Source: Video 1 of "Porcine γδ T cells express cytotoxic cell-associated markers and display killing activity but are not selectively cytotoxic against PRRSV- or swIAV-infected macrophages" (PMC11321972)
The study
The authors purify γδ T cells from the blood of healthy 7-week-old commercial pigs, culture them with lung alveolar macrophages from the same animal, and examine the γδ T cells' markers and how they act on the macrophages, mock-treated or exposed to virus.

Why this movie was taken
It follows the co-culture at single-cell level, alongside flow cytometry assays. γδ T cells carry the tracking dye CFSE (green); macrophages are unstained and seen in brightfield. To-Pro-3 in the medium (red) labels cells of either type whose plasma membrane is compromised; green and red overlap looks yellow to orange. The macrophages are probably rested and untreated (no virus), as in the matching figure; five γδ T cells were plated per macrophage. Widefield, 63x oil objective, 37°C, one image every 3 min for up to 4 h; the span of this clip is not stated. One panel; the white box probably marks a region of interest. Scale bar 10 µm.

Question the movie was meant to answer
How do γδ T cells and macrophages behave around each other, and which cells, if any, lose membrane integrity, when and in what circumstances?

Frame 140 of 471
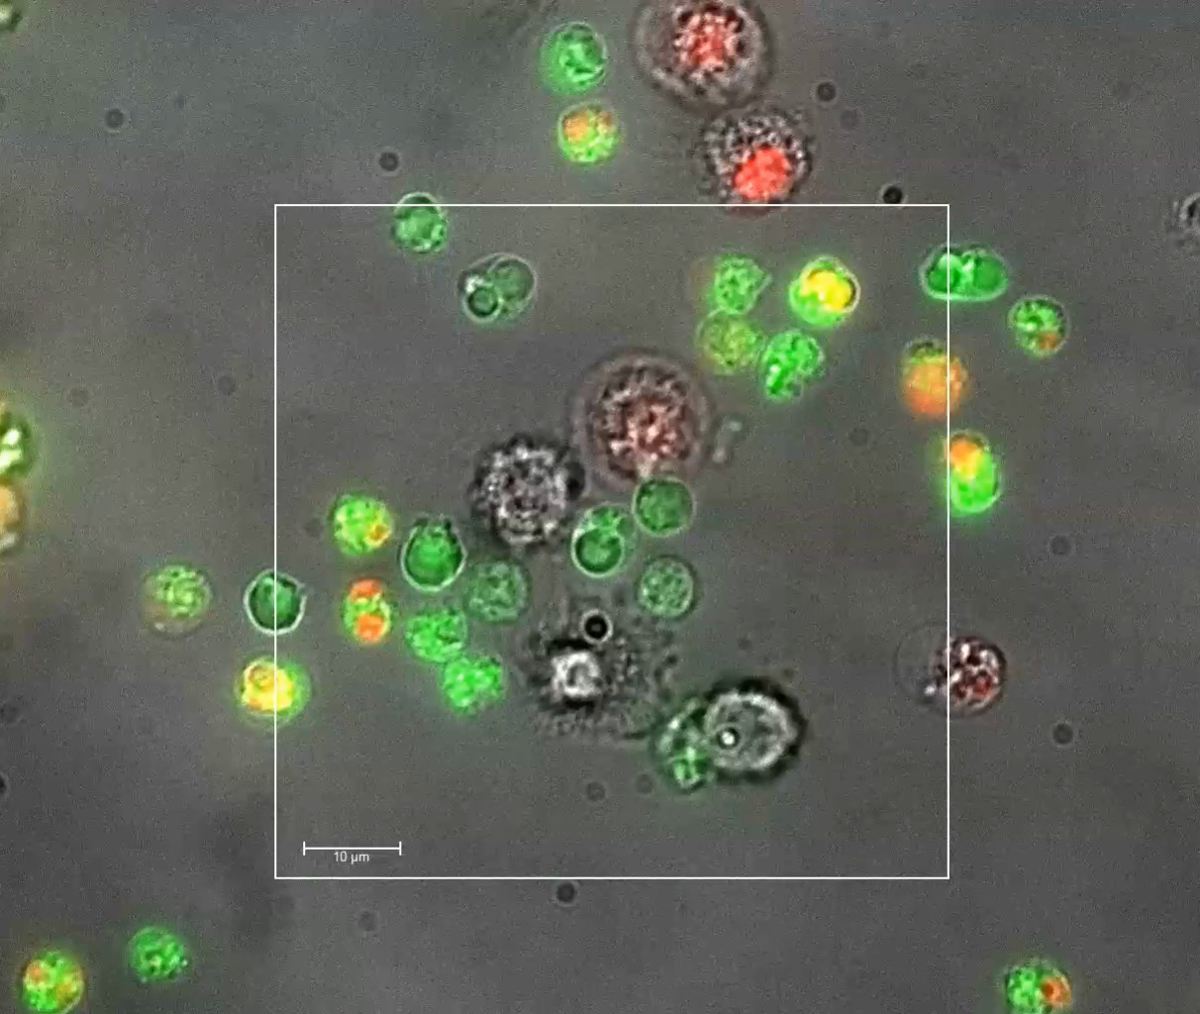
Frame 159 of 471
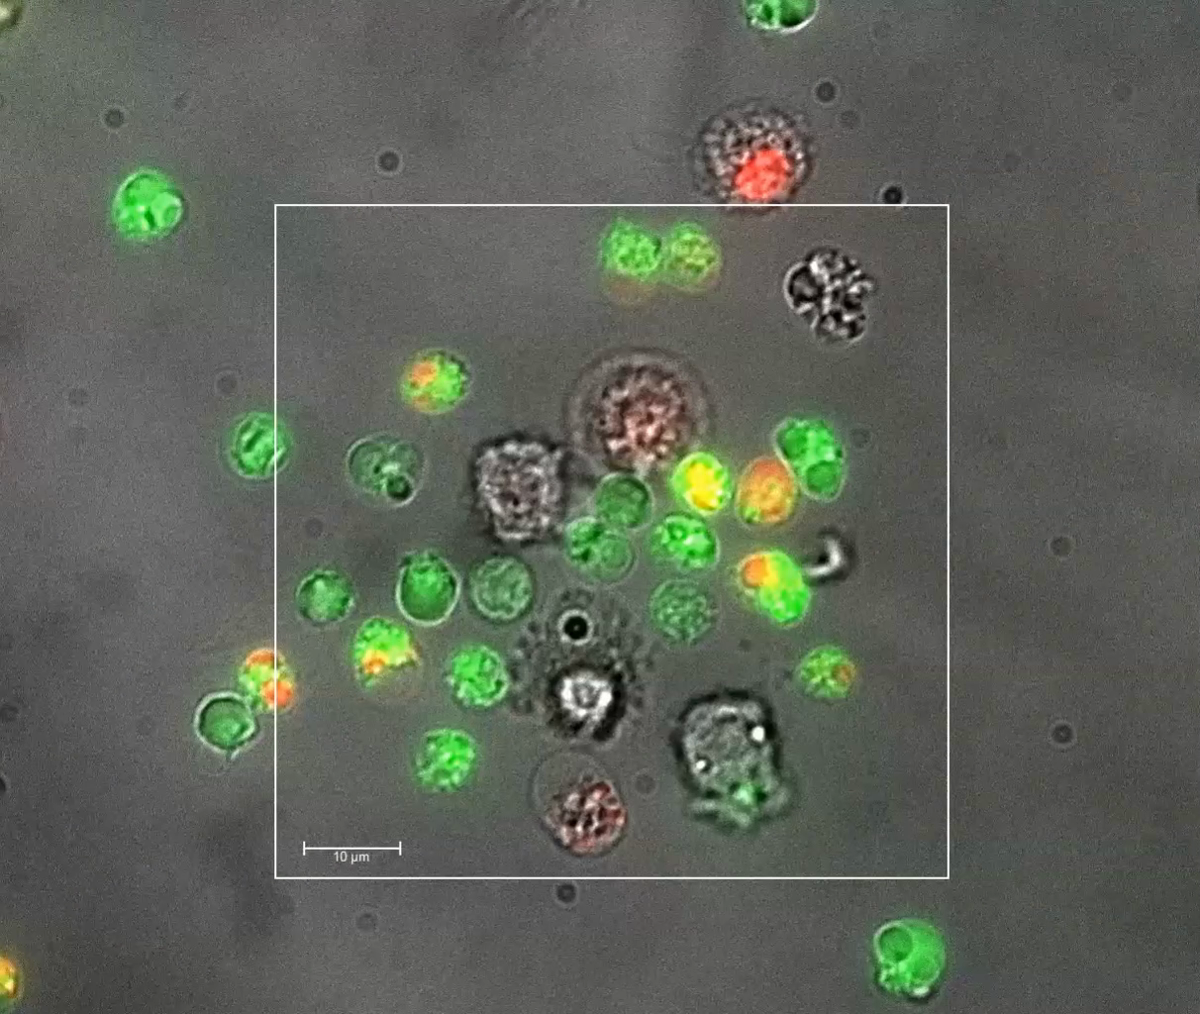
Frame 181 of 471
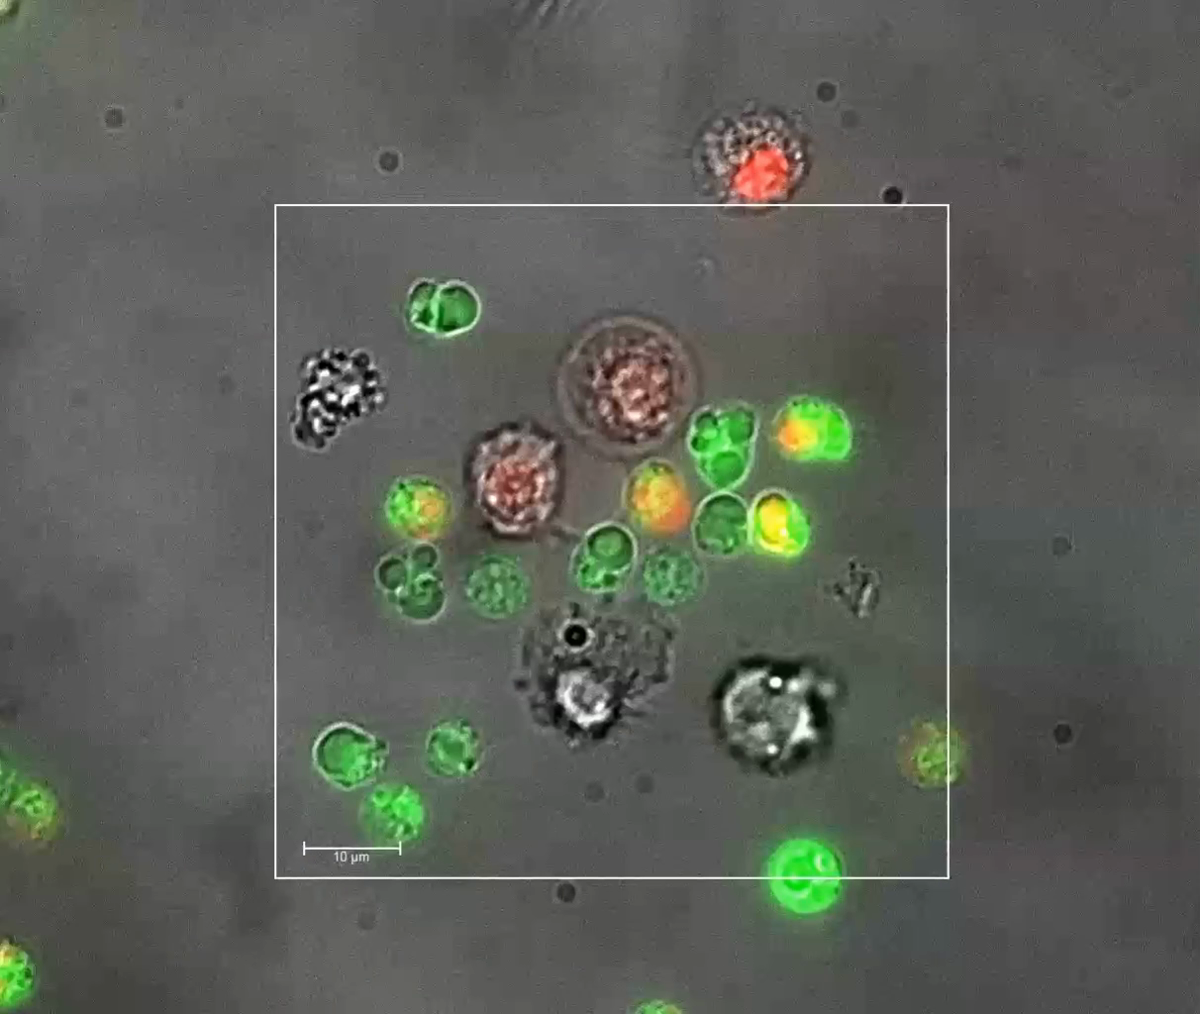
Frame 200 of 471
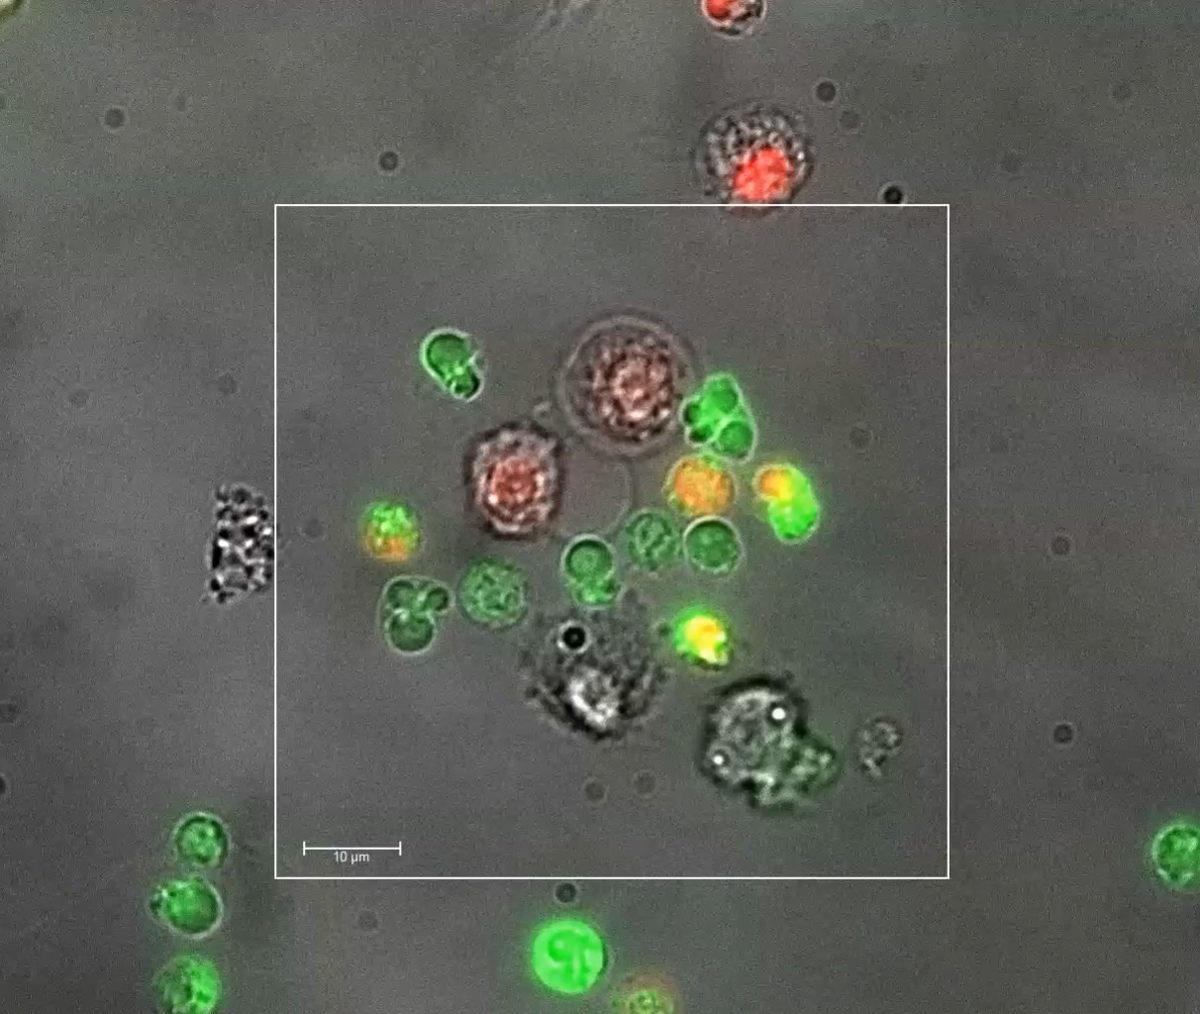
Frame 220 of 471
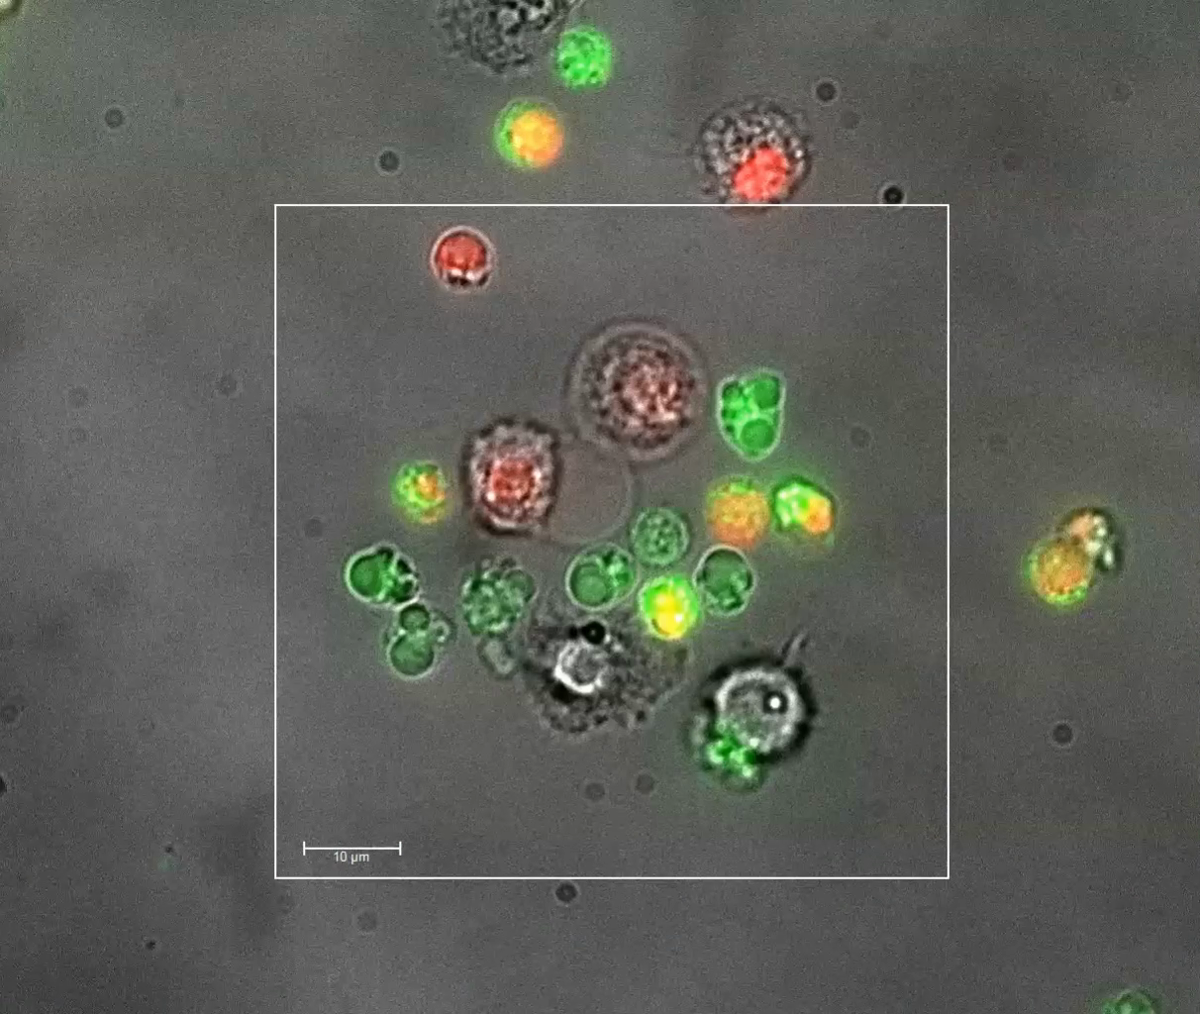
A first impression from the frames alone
One macrophage goes through a staged death: bleb, contraction, dye entry with ballooning, then a thin-walled bulge that persists. Seen: a dark bleb appears while To-Pro-3 is still excluded (about 121-140), the body becomes angular and contracts (148-159), dye and a pale one-sided bulge appear (about 162), the signal climbs until about 261, and a faint arc of the bulge remains into later frames. Known: blebbing before dye entry fits apoptosis, and ballooning during dye entry fits secondary necrosis or another lytic death. Inference: at the probable 3 min per image, about 12 min of blebbing precedes leakage, and the bulge neither bursts nor collapses afterwards. Intact T cells lie on that flank, so delayed T cell killing is possible. This is one event, without controls.

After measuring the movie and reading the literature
A dying macrophage blebs, leaks, then balloons
In one pig lung macrophage (1 of 3 attached cells in view that began dye-free), a bleb appeared about 9-12 minutes before dye clearly entered, and a clear membrane balloon about 9 µm wide then stayed attached and slowly shrank; what killed the cell was not tested.

One of the three attached macrophages that began dye-free in this field dies during the film; what killed it, and by which pathway, is untested, because there is no macrophage-only film, no death reporter and no raw channel data.

Its shape changes can be ordered. The file shows 48 real images, each held for ten frames, and frame 162 is the panel stamped 00:48 in the paper, which confirms three minutes per image. Until about 33 min the macrophage is round, granular and dye-free, with T cells on its right flank from about 18 min; before that a dye-positive T cell touched the same place. A dark bleb is clear at 36-39 min and a tongue-like flap at 42-45 min. Nuclear dye is unmistakable at 48 min and may begin at 45. A weaker shift at 36-42 min appears in one colour difference but not the other, as compression would give. The bleb thus leads clear leakage by 9-12 min.

A thin-walled balloon is plain as dye enters, though the flap may be its start. It grows to about 9 µm by 78 min, then shrinks to about 7 µm by 141 min, still attached, while an attached dead neighbour stays put. Dye plateaus at about 69 min. Two parts of the first reading fail: the body does not clearly contract before leakage, but shifts about 4 µm and shrinks mostly later, and the balloon does deflate slowly.

Secondary necrosis after a blebbing, apoptosis-like death fits best. The same sequence has been filmed in mouse macrophages, where it depends on gasdermin E, and human γδ T cells make tumour targets balloon. Direct pore-driven lysis remains possible, more so because little shrinkage precedes leakage.

The T cells' role is weaker. Bulk assays support contact- and calcium-dependent killing, but in this film the other two initially dye-free macrophages survive beside T cells or T cell material, and others were already dead.

The authors chose this cell as their killing event in Figure 4 and printed the sequence in Supplementary Figure 9; in the passages I read they do not describe bleb or balloon. By eye only, a T cell still lies against the balloon wall after the stage labelled detachment. What is left as new is the timing, in one cell, of a known way to die.

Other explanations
1) Spontaneous, handling or light-induced death of a rested macrophage. For: 2 attached macrophages dye-positive at frame 1, others drifting in dye-positive; 2 of 3 T-cell-accompanied macrophages survive; no macrophage-only movie. Against: killing in bulk is above macrophage-only background and contact- and Ca2+-dependent, which does not test this cell. 0.45 as the cause.
2) Primary pore-driven lysis (perforin, or gasdermin D pyroptosis) without apoptosis. For: ballooning at or just before dye entry; little prior shrinkage; sustained pyroptotic balloons in macrophages when rupture is blocked by NINJ1 loss or glycine (PMC9754625). Against: bleb about 10 min earlier, which is weak evidence. 0.35 as the mode.
3) Optical halo, overlap with neighbour, or drift. Against: wall moves smoothly out then in over about 30 images while the attached top cell moves under 3 px. 0.03.
4) Dye before bleb. R-G rises slightly from image 13, when the bleb is first clear, but R-B does not. 0.1; needs raw data.
5) Contact with a dying T cell as the trigger: a dye-positive T cell touches the flank over 0-18 min. Not excluded; about 0.15, shared with rivals above.

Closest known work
Nearest: PMC5216131 (passages opened): time-lapse at one image per 2 min of etoposide-treated macrophages, blebbing then ballooning, dependent on DFNA5/GSDME. Same: sequence and cell type. Differs: drug trigger, mouse, mechanism tested.
PMC10701743 (passages opened): human Vδ2 T cells make mesothelioma cells balloon in live imaging, with cleaved caspase-3 and GSDME. Differs: human tumour targets.
PMC9754625 (passages opened): macrophage ballooning sustained by NINJ1 loss or glycine. Differs: inflammasome trigger, rupture blocked.
PMC9043813 (passages opened): CTL-induced apoptosis, then secondary necrosis. Differs: CD8 T cells, leukaemia targets.
PMC10533871 (γδ single-cell killing): word search only, no match.
Left as new: only the timing (bleb to dye 9-12 min; balloon still attached 93 min after dye entry, slowly deflating) for one porcine alveolar macrophage.

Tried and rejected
Early dye at images 13-15: not counted because R-B did not rise. Contraction at f148-159 as a distinct step: not supported. Red tint inside the balloon (R-G about 4-8 at images 20-26, then mostly 0-4): not claimed, since colour may blur in from two red neighbours. Whole-body segmentation merged with neighbours in several images, so only clean images were used. Edge detection by local deviation and dust registration failed; T cell tracking missed many cells; none was used for a claim. Checks failed in code.

